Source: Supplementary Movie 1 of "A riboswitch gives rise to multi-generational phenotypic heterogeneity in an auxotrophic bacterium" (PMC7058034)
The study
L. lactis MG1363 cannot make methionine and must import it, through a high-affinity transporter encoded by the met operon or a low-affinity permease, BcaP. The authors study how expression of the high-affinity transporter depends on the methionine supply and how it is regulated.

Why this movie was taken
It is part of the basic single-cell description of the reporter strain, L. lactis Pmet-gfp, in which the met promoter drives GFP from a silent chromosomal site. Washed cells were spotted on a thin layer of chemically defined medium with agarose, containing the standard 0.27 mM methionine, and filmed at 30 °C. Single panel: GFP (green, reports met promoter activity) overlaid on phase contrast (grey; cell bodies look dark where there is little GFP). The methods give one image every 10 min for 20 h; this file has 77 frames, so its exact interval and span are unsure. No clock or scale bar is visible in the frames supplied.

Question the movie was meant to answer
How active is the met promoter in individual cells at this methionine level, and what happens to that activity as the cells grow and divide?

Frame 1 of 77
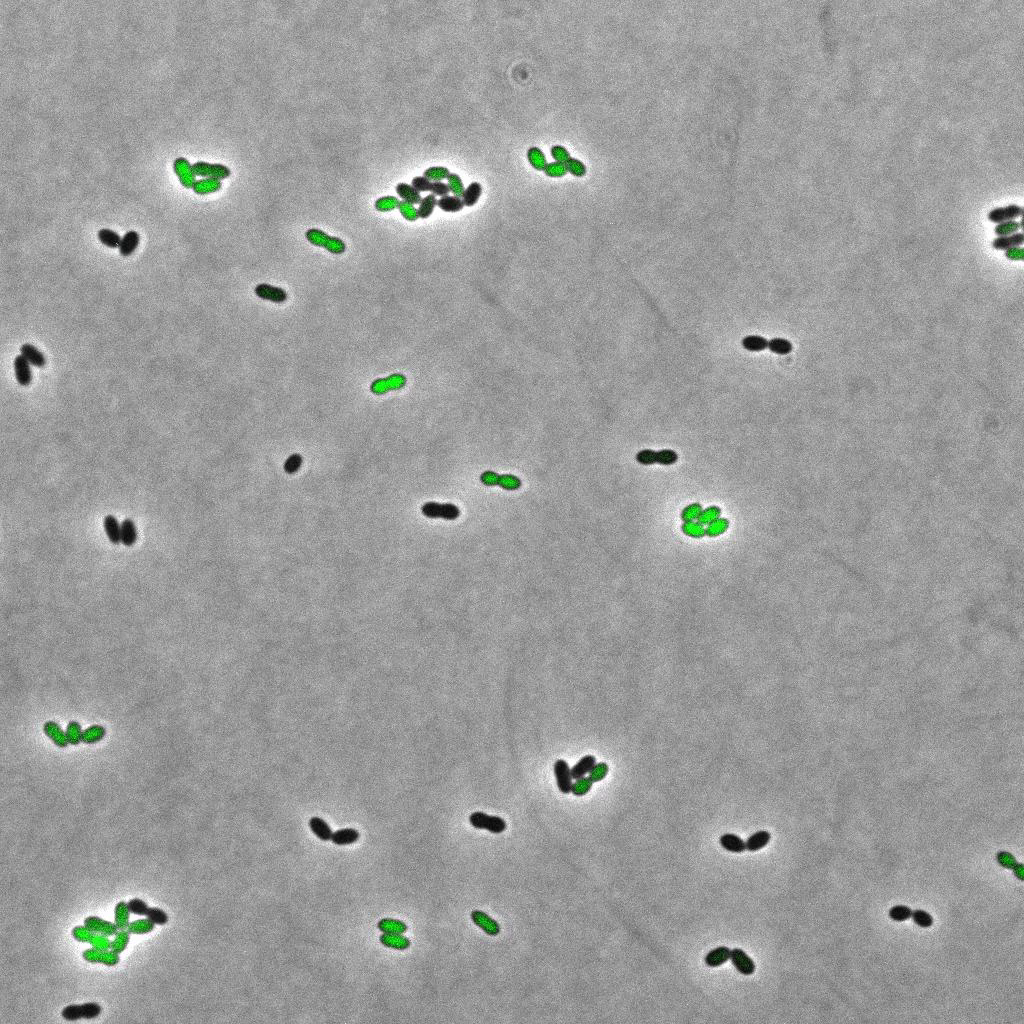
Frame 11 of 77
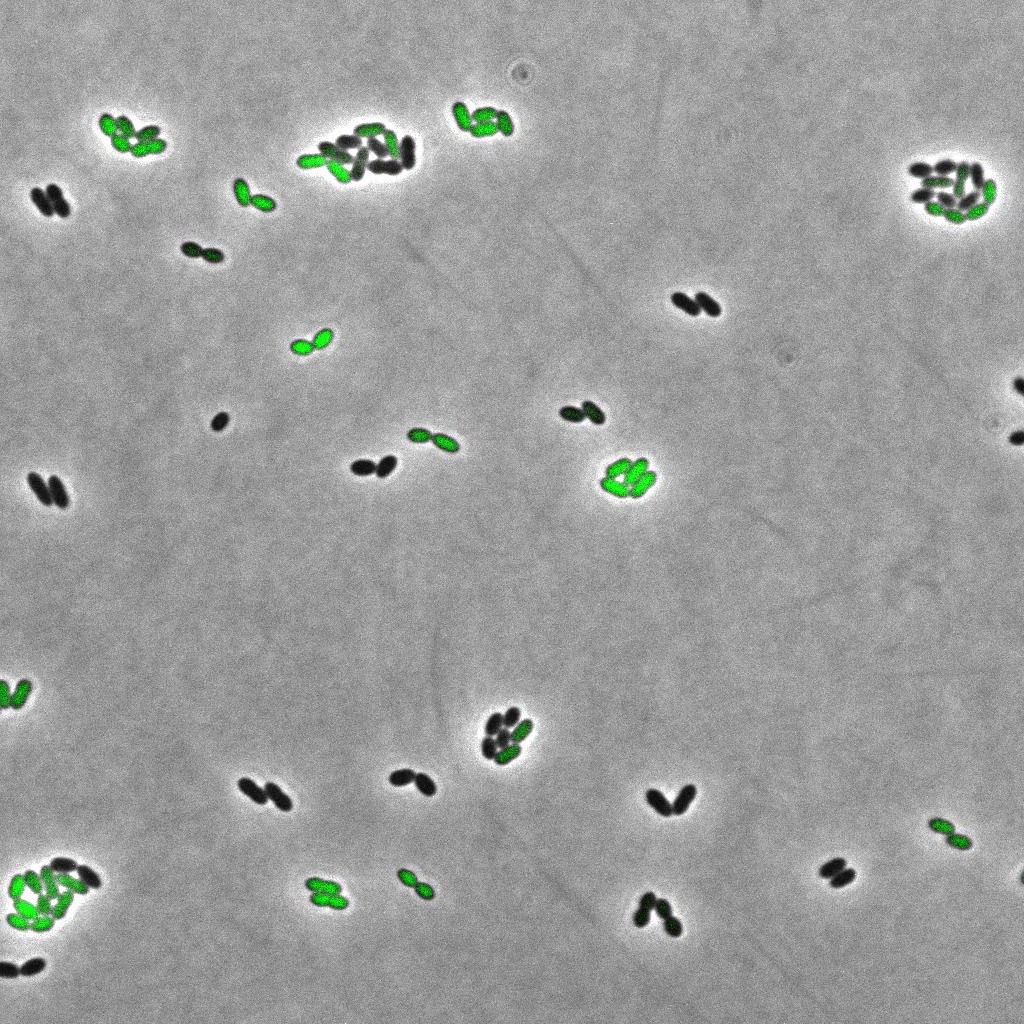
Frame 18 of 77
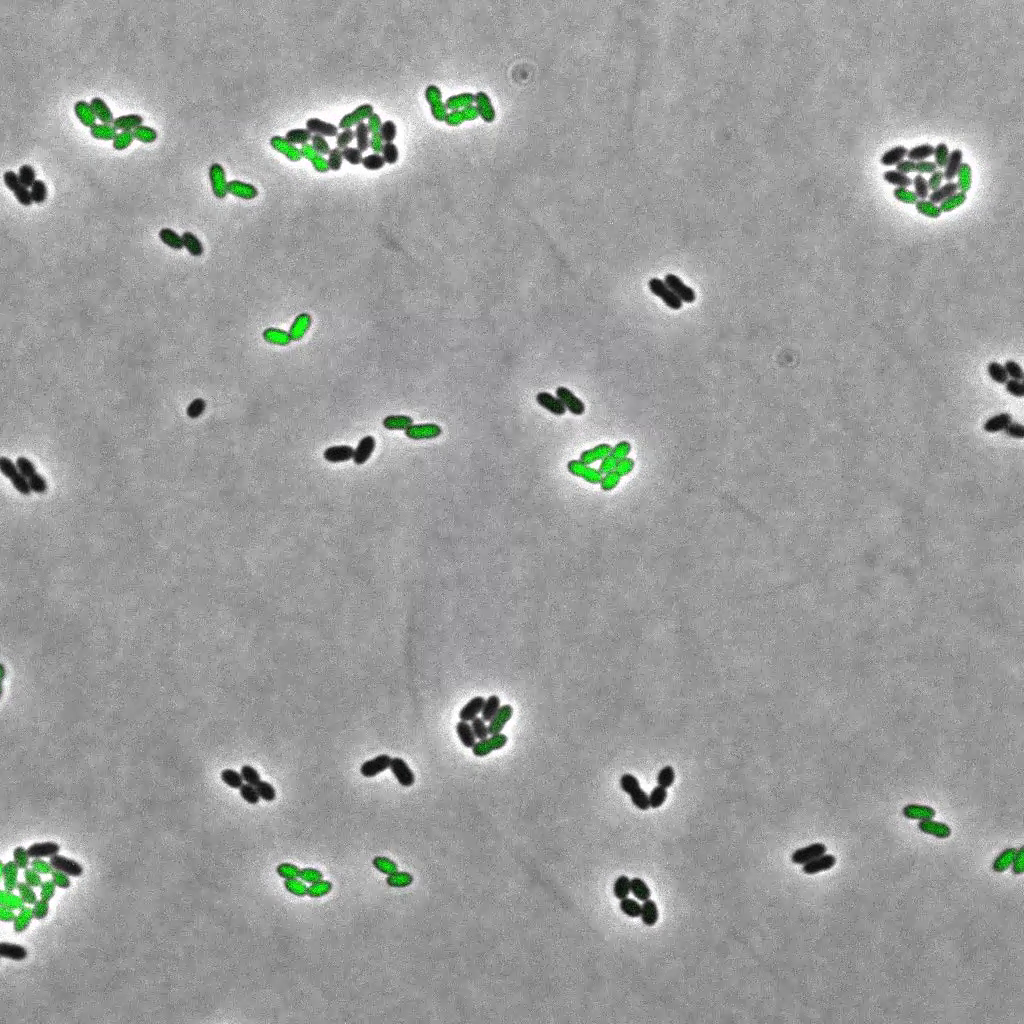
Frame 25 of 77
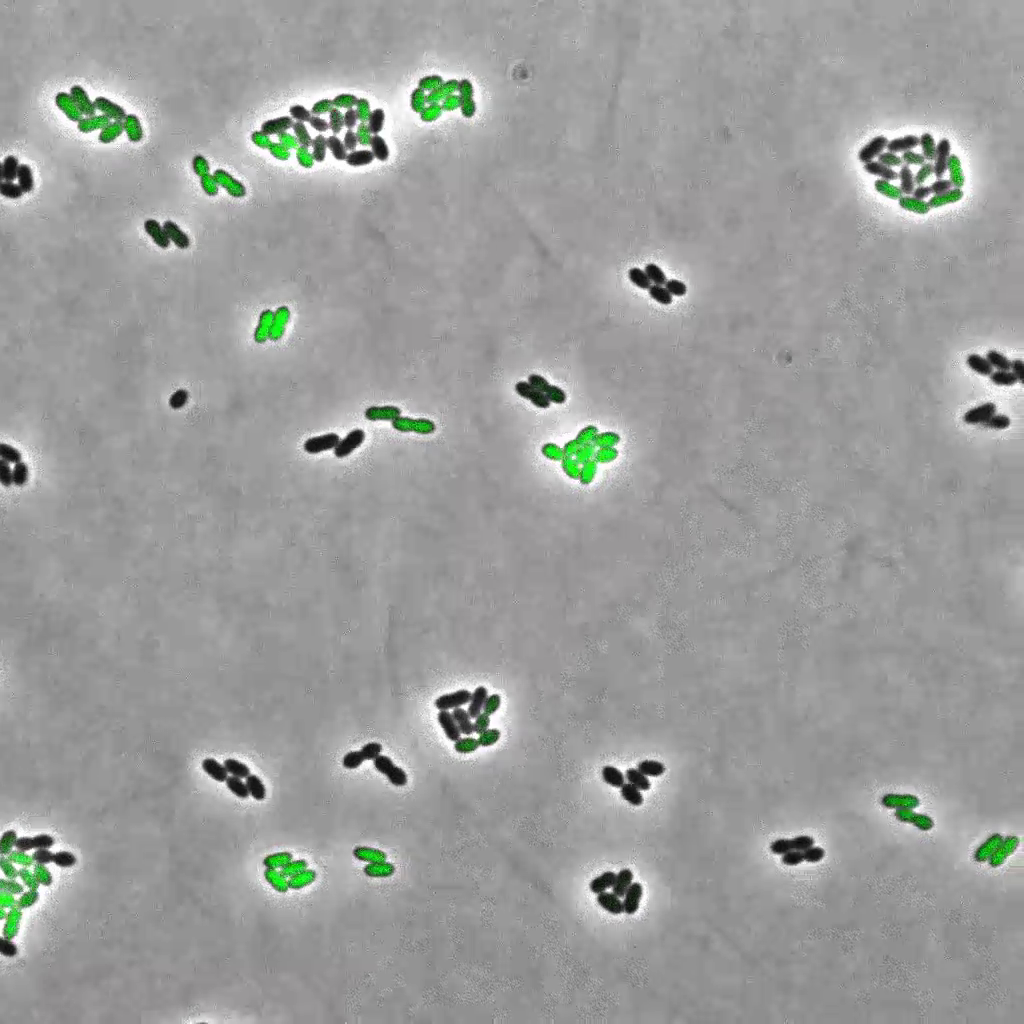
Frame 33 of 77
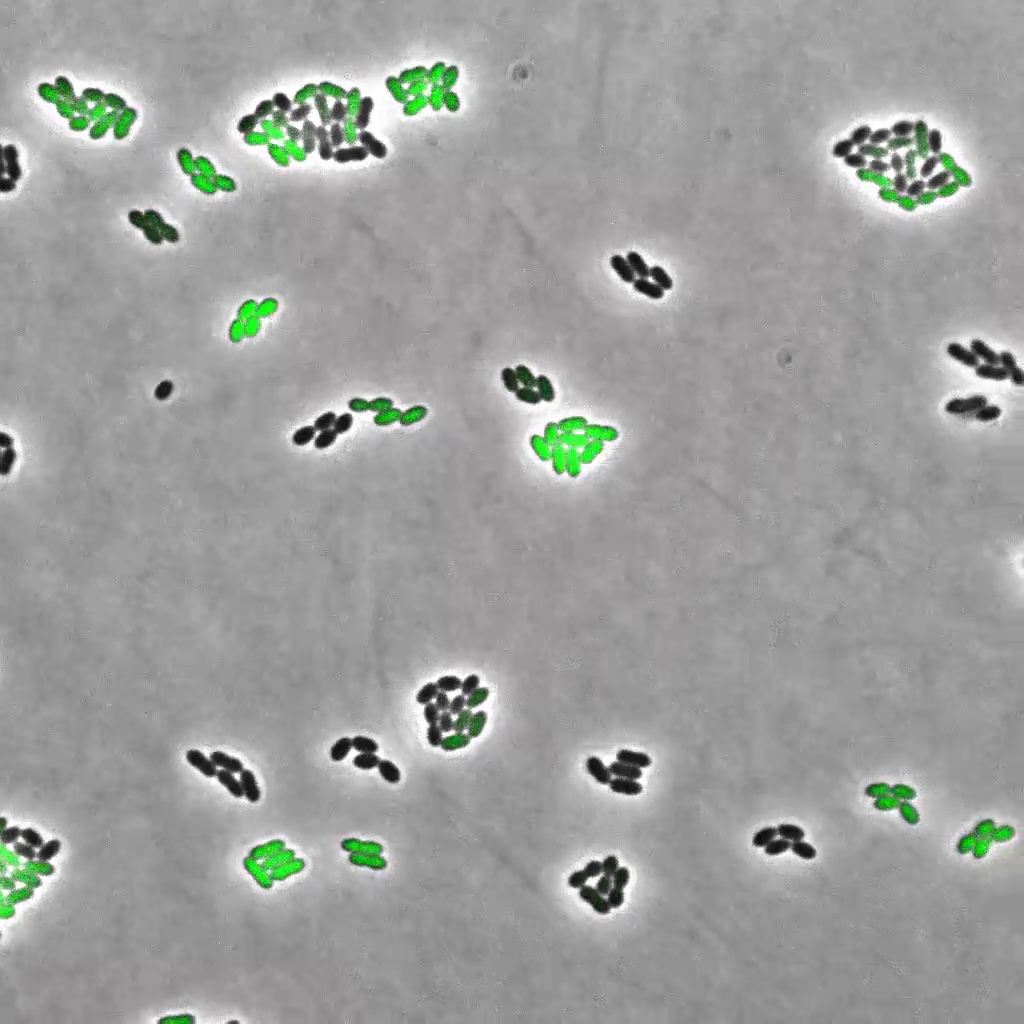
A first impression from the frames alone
A family near the detection limit becomes uniformly weakly positive, a candidate for slow activation of an almost silent lineage. Seen: in the first ~20 frames these cells are hard to tell from negative cells at display contrast. By frames 42-59 every cell carries weak GFP, and by frame 77 the family is clearly distinct from the negative family it touches. The whole family rises together over several divisions, with no single cell jumping. The notes treat it as a dim expresser that faded and recovered, and find no switch from negative to positive. Inference: it could instead be a slow, family-wide exit from a nearly silent state, which would blur the line between 'off' and 'low'. Alternatives are a low state inherited from the start and amplified by a medium-wide cue, slow GFP maturation, or display scaling. True negatives staying dark argues against a uniform offset.

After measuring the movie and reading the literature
A dim bacterial family brightens without clear switching
One faintly glowing family of bacteria, already brighter than its dark neighbours in the first frame, fades and then slowly brightens, but the published video cannot show that a silent family turned itself on.

The decisive test, raw GFP against a promoterless strain, cannot be run on these files, and the published overlay clips low green to zero. What follows concerns one family in one movie.

That family does brighten, but it does not begin silent. Its two founding cells carry about 11 display units in frame 1, against zero in clean negative families, a difference visible by eye. The signal falls to about 5, then climbs to about 29 while the family grows five-fold in area. Its cells do not rise in lockstep: they span 5-16 at frame 38 and 21-35 at frame 59. The file holds about 44 distinct images stretched to 77, and the signal steps at frames 38 and 59, where compression texture also changes. The net rise survives comparison of sharp frames; the exact trough does not.

I first read this as a cue shared across the field. The measurements support that only in part. From frames 38-41 to 52-55, 8 of 8 trackable GFP families rise. Earlier, however, 8 of 11 were already rising while the target and two others fell, and one medium family later makes less GFP per area.

Did the target change more than its neighbours? That depends on the hidden black level. Its late-to-early synthesis ratio is 15.6 if nothing is clipped, 2.1 if 20 units are clipped and 1.4, like other families, if 50 are. So a special slow activation can be neither shown nor excluded. Growth also nearly halves in rate, so weaker dilution contributes.

In Movie 2, at 0.025 mM methionine, 9 of 10 large dark families rise from the display floor, while dark non-growing cells stay there, apart from 1 of 23. But this happens as colony growth stalls, unlike the target. At 1 mM there is no lasting rise. Movie 4 as supplied matches Movie 2 in all 13 frames sampled and is not a replicate.

The source paper reports that GFP-negative colonies weakly express the transporter at low methionine, and Fig. 5c shows weakly green colonies. It says fluorescence does not change during proliferation, which these traces do not strictly support. I found no lineage intensity trace in what I read. What remains new is a modest time course of a known low state. Its rise is seen; its cause, including methionine depletion, is untested.

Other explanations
1. Near-constant synthesis plus slower dilution, clipping and codec steps: about 25%. For: growth rate nearly halves; steps at f38 and f59; ratio falls to 1.1 if 100 units are clipped. Against: needs an offset comparable with bright families' signal.
2. Lineage-specific slow exit from an almost silent state: about 15%. For: the target has the largest late/early ratio (15.6, next 2.2) if little is clipped, and rises later than 8 of 11 families. Against: GFP at frame 1; the excess vanishes if about 50 units are clipped.
3. Slow GFP maturation, lamp, focus or crowding light: about 10%. Against: clean negatives stay at 0, families move in different directions early, and the target first falls. Sub-clip changes in negatives cannot be excluded.

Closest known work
PMC7058034 (source; opened): reports weak met expression in GFP- colonies and dose dependence, by endpoint flow and snapshots. Left as new: only the within-family time course, and that displayed fluorescence is not constant. PMC7375092 (opened, keyword passages): same group's L. lactis sulfur amino acid biosensors, GFP output following supply; no dim-lineage analysis in passages read. PMC3771891 and PMC12456302 (abstract openings only, not opened): T-box/CodY control of methionine genes in S. aureus; inherited expression memory in microcolonies.

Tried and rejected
- Synchronous field-wide cue, my first reading: weakened. 3 of 11 families fall early while 8 of 11 rise; medD synthesis later falls.
- Single common gain or visible uniform offset: rejected.
- neg5 as a switch: a merge. brtG and medJ drops: merges, excluded.
- Movie 4 as replicate: identical to Movie 2 in sampled frames.
- Movie 2 as a direct repeat: weakened, its rise accompanies growth arrest.
- First lone-cell control missed its cell; replaced by 23 non-growing dark cells, which may be inactive and do not exclude growth-linked autofluorescence.
- Frame-77 segmentation found 5 cells; not relied on.
- Cannot be run: raw GFP, true black level, a promoterless control, methionine measurement, full lineage tree.

